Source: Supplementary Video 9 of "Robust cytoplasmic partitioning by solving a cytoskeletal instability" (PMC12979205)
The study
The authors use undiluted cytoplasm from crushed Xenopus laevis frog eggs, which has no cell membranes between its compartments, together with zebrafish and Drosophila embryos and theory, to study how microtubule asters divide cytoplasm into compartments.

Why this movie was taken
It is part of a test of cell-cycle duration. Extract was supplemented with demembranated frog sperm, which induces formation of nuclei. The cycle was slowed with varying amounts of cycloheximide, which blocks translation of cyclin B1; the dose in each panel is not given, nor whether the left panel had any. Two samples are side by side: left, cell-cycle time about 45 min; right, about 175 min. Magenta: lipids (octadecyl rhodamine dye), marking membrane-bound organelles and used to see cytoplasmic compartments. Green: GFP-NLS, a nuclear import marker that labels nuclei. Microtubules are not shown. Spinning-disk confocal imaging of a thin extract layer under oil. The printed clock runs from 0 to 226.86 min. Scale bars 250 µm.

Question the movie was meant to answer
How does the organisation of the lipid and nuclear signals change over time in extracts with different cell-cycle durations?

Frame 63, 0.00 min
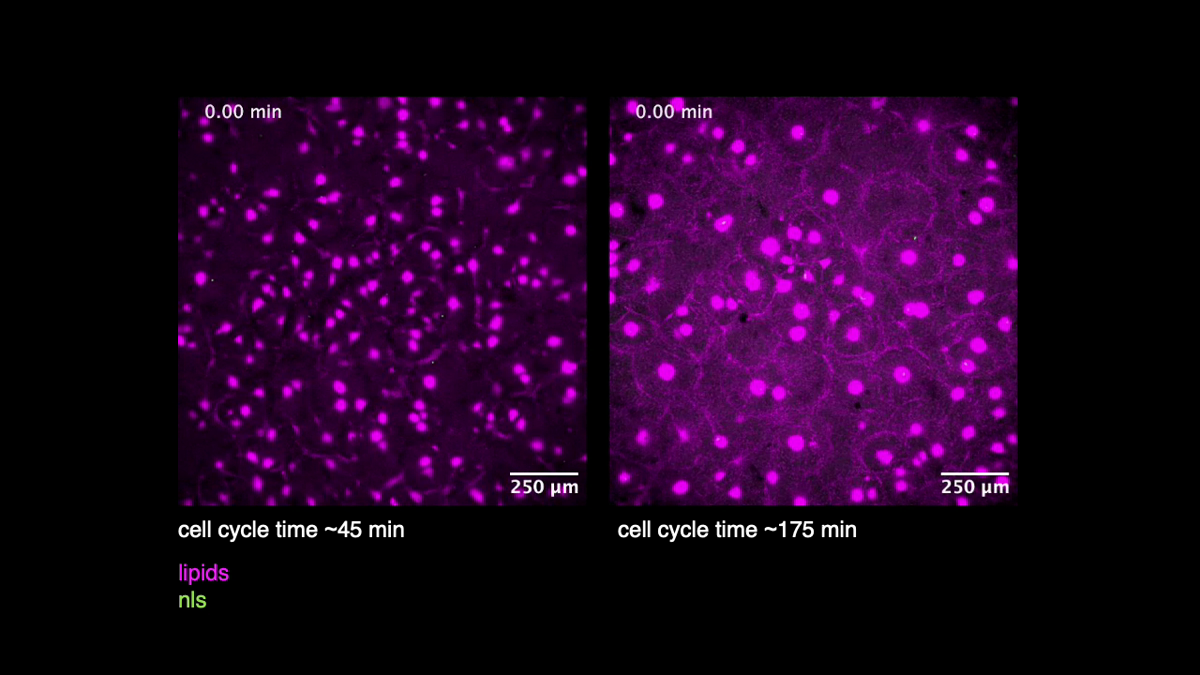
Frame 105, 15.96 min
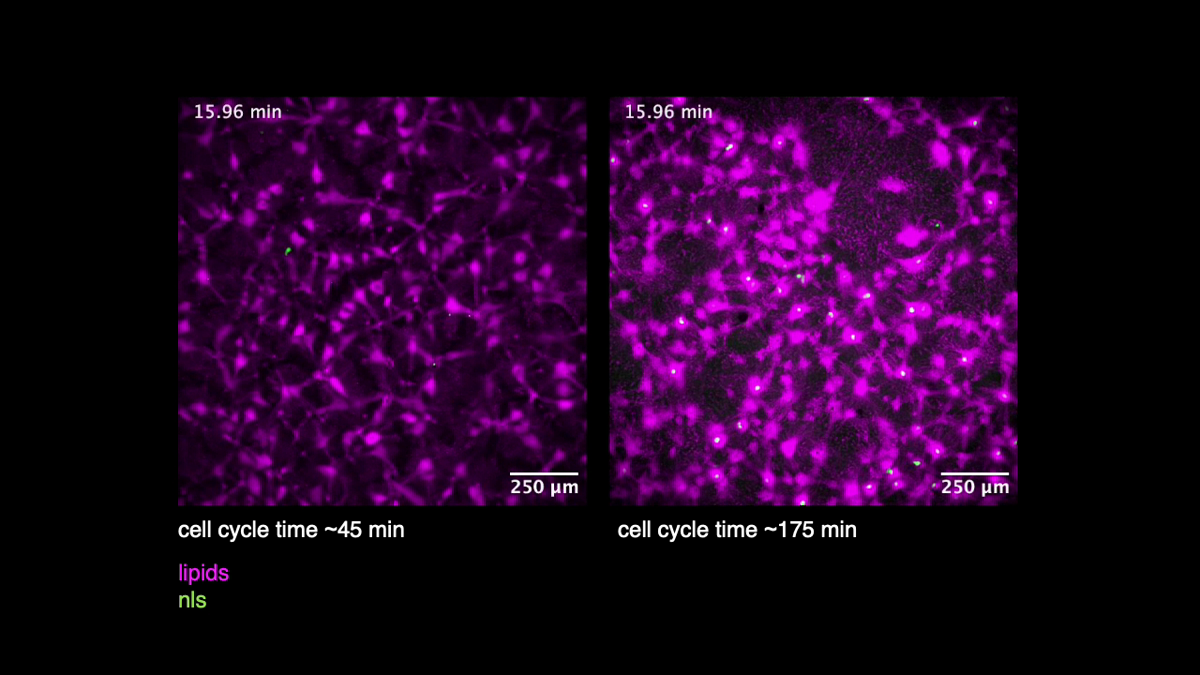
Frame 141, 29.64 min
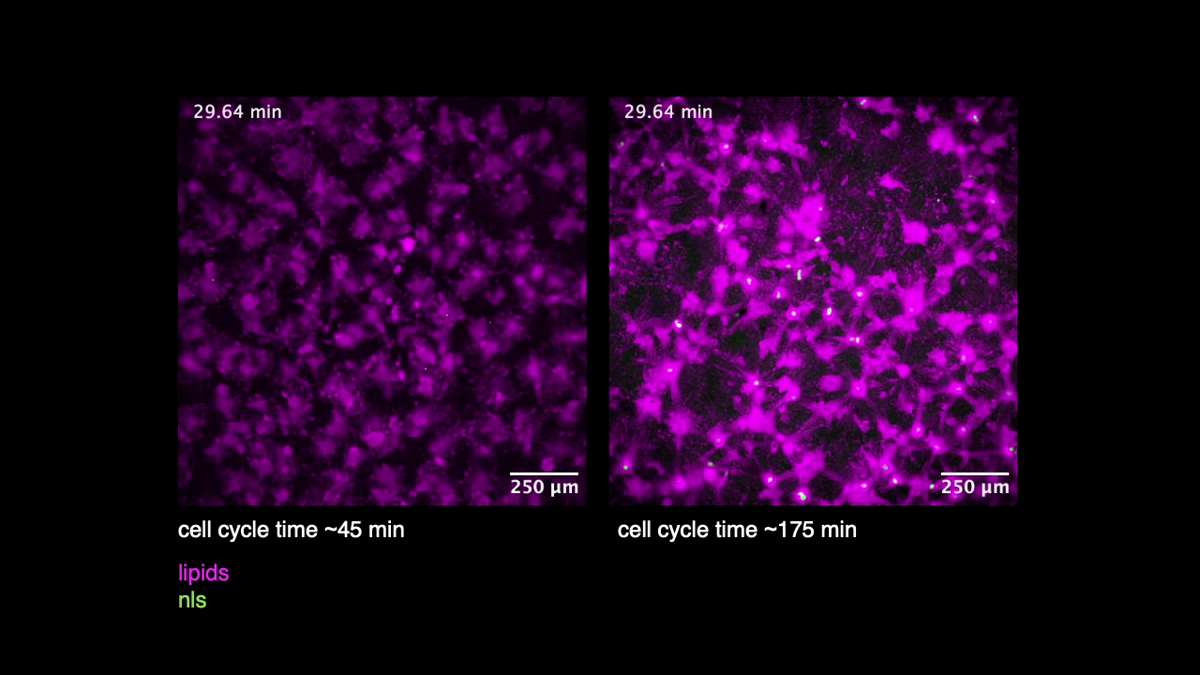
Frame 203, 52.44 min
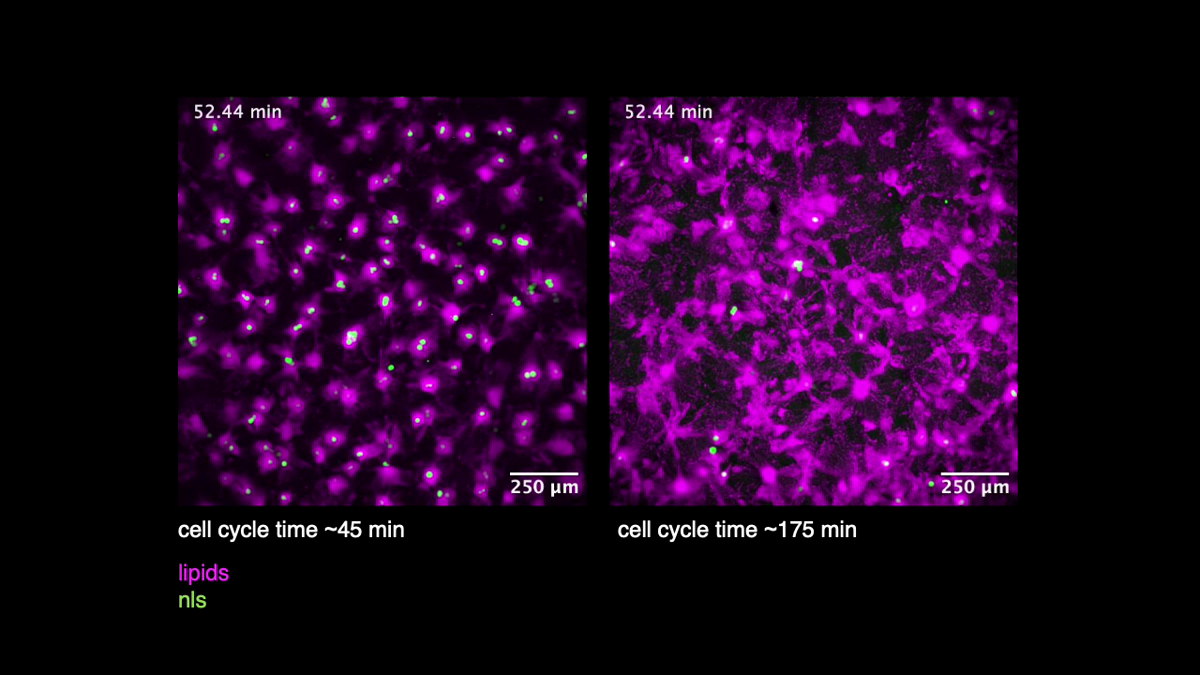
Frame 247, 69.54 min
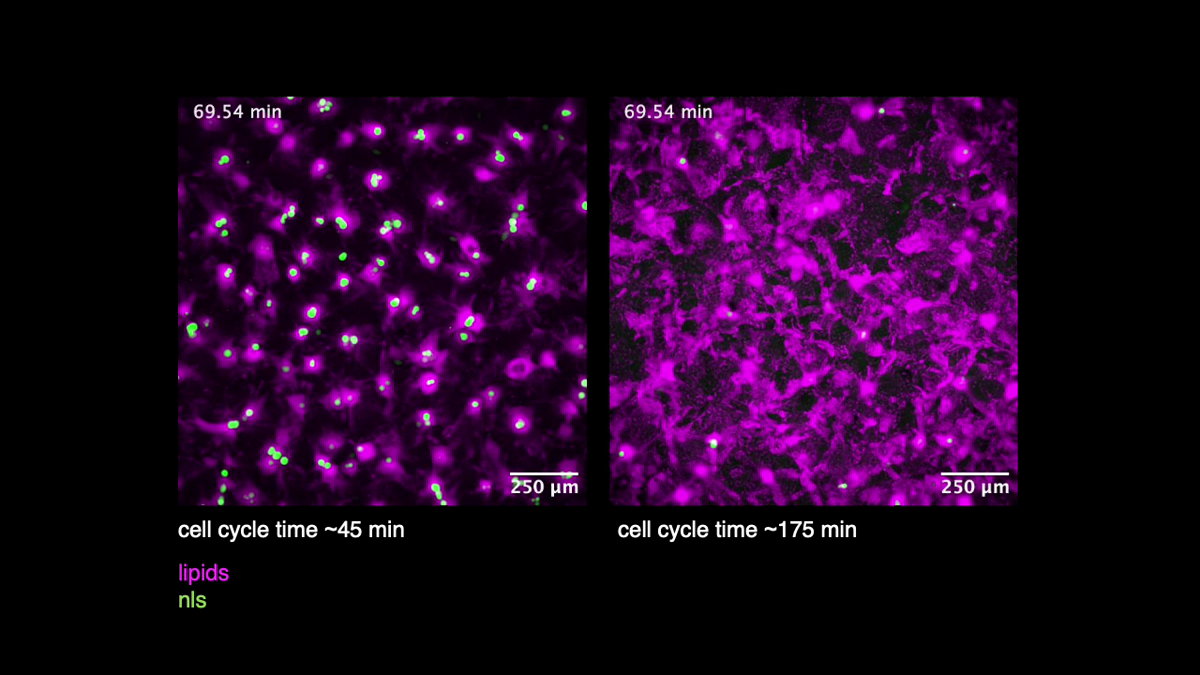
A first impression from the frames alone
Peripheral membrane rings stay at fixed radius and break into secondary clumps. Circular lipid shells about 100-130 µm in radius sharpen around foci, do not contract inward, then thicken and fragment into many clumps between the original centres, most without GFP-NLS. Purely inward dynein transport would not leave a stable shell. Inference: membrane may accumulate at growing plus ends, at a zone where inward and outward transport balance, or where microtubules from neighbours overlap. The clumps could become secondary organising centres, which would explain how order is lost within about 15 min.

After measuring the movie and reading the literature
Membrane rings around first asters become clumps
In one sample of slowed frog-egg extract, 14 measurable membrane circles about 110 µm in radius mostly kept their size for eight minutes, and membrane clumps that mostly lack nuclei then lay along most of them, while one circle without a central cluster shrank instead.

Two tests come first. No microtubules were imaged in this movie, so the rings' place on the asters cannot be measured. The idea that clumps become organising centres was tested in Video 2 and came out against: membrane peaks without a tubulin focus had tubulin/background of 0.89-1.06, against 0.91-0.94 at membrane-poor points, although fibres seem to converge on one node by eye.

What is seen is narrower than the first reader wrote. In one slow sample, thin membrane circles surround 11 of 47 to 13 of 52 foci in the first minutes, against 4-7% of random points. Of 14 rings followed from 2.3 to 10.3 min, 13 moved slower than 1 µm/min around a radius of about 110 µm, and 9 brightened. One further ring, without a central focus, shrank to about half its radius on its clean side, though 2 of its 13 sectors moved outward. So a fixed radius is usual, not universal.

Clumps do form on the rings. At 10.3 min, 13 of 14 rings carried a clump, and clumps were about three times as dense on rings as just inside, outside or across the field. The enrichment then faded, to 7 of 14 rings denser than both sides at 17 min. Clumps mostly lack GFP-NLS (5 of 158 at 9.1 min, against 44 of 88 near original foci), but most original foci lacked it at time zero.

The cause is inferred. I favour membrane collecting at aster edges where inward transport is incomplete or opposed. The best support is Extended Data Fig. 5: with dynein partly inhibited, bright clumpy membrane lines mark aster borders, and none are visible at full inhibition. Earlier work found the fastest dynein-driven ER movement at the growing aster edge. Against this, arrested controls have dark borders, that earlier work saw depletion rather than a shell, and the slow panel is not said to contain dynein inhibitor. Reversed-polarity asters and shells cut at several depths remain open.

No other movie shows circular rings (0 of 4 with lipid). The fast panel of Video 9 has weak early arcs that disperse by about 24 min, so the effect is not clearly tied to a slow cycle.

The paper does not describe the rings, but Fig. 1j and Extended Data Fig. 5 show related membrane lines without comment. What is left as new is the circular, nearly stationary form and the clumps along it. Imaging tubulin at these early times would decide the cause.

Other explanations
(1) Outward transport or tip attachment piles membrane at plus ends, about 10%. For: a steady shell. Against: ER moved neither way with dynein inhibited, and no border lines are visible at full inhibition. 
(2) Edges of microtubule-poor zones around acentrosomal, reversed-polarity asters, about 15%. For: such circular zones occur in early interphase and beside sperm nuclei; half of the foci stay NLS-negative at 9 min. Against: no bright ER ring in the passages read; cannot be tested without tubulin here. 
(3) Optical sections or projection of shells at several depths, about 15%. For: crossing rings and a ring without a focus. Against: explains geometry, not why a shell exists. 
(4) Actomyosin contraction, about 5%. Against: cytochalasin B present. 
(5) Clumps as secondary organising centres (a separate claim, about 10%): came out against. In Video 2, 8-12 lipid peaks per frame without a tubulin focus had tubulin/background 0.89-1.06, v 0.91-0.94 at lipid-poor points. Fibres appear to converge on one node by eye.

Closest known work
Nearest: PMC7759381 (Pelletier et al. 2020, opened). Same: membrane around asters in frog extract, burst of dynein-driven movement at the aster edge. Differs: depletion just inside the edge; no standing bright ring or ring-to-clump change in the passages read. 
PMC12979205 (source, opened): Extended Data Fig. 5 shows the same kind of border membrane, irregular and under a dynein inhibitor. 
PMC12516129 (J Cell Sci 2025, opened): circular microtubule-poor zones with central foci; dynein takes ER into compartments; no bright ER shell in the passages read. 
PMC4764591 (Foster et al. 2015, abstract only): contraction of stabilised microtubule networks. 
Left as new: near-circular rings of nearly fixed radius without dynein inhibitor, with clumps along them.

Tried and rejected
Tracking all sectors gave mostly background network (7.2 per focus v 5.8 at random centres), with 20% moving inward and 20% outward faster than 1.5 µm/min; only concentric rings were kept. Three tracking widths were compared because a narrow one caps speed. Left panel, 70-160 µm test: 8/73 v 15/400 (frame 63), 10/70 v 18/400 (67), 7/72 v 14/400 (69), 2/64 v 24/400 (75); at 40-160 µm little or no excess. First crop coordinates were wrong and were replaced. My first draft said the rings brighten and that no paper shows this kind of membrane line; checks narrowed both.

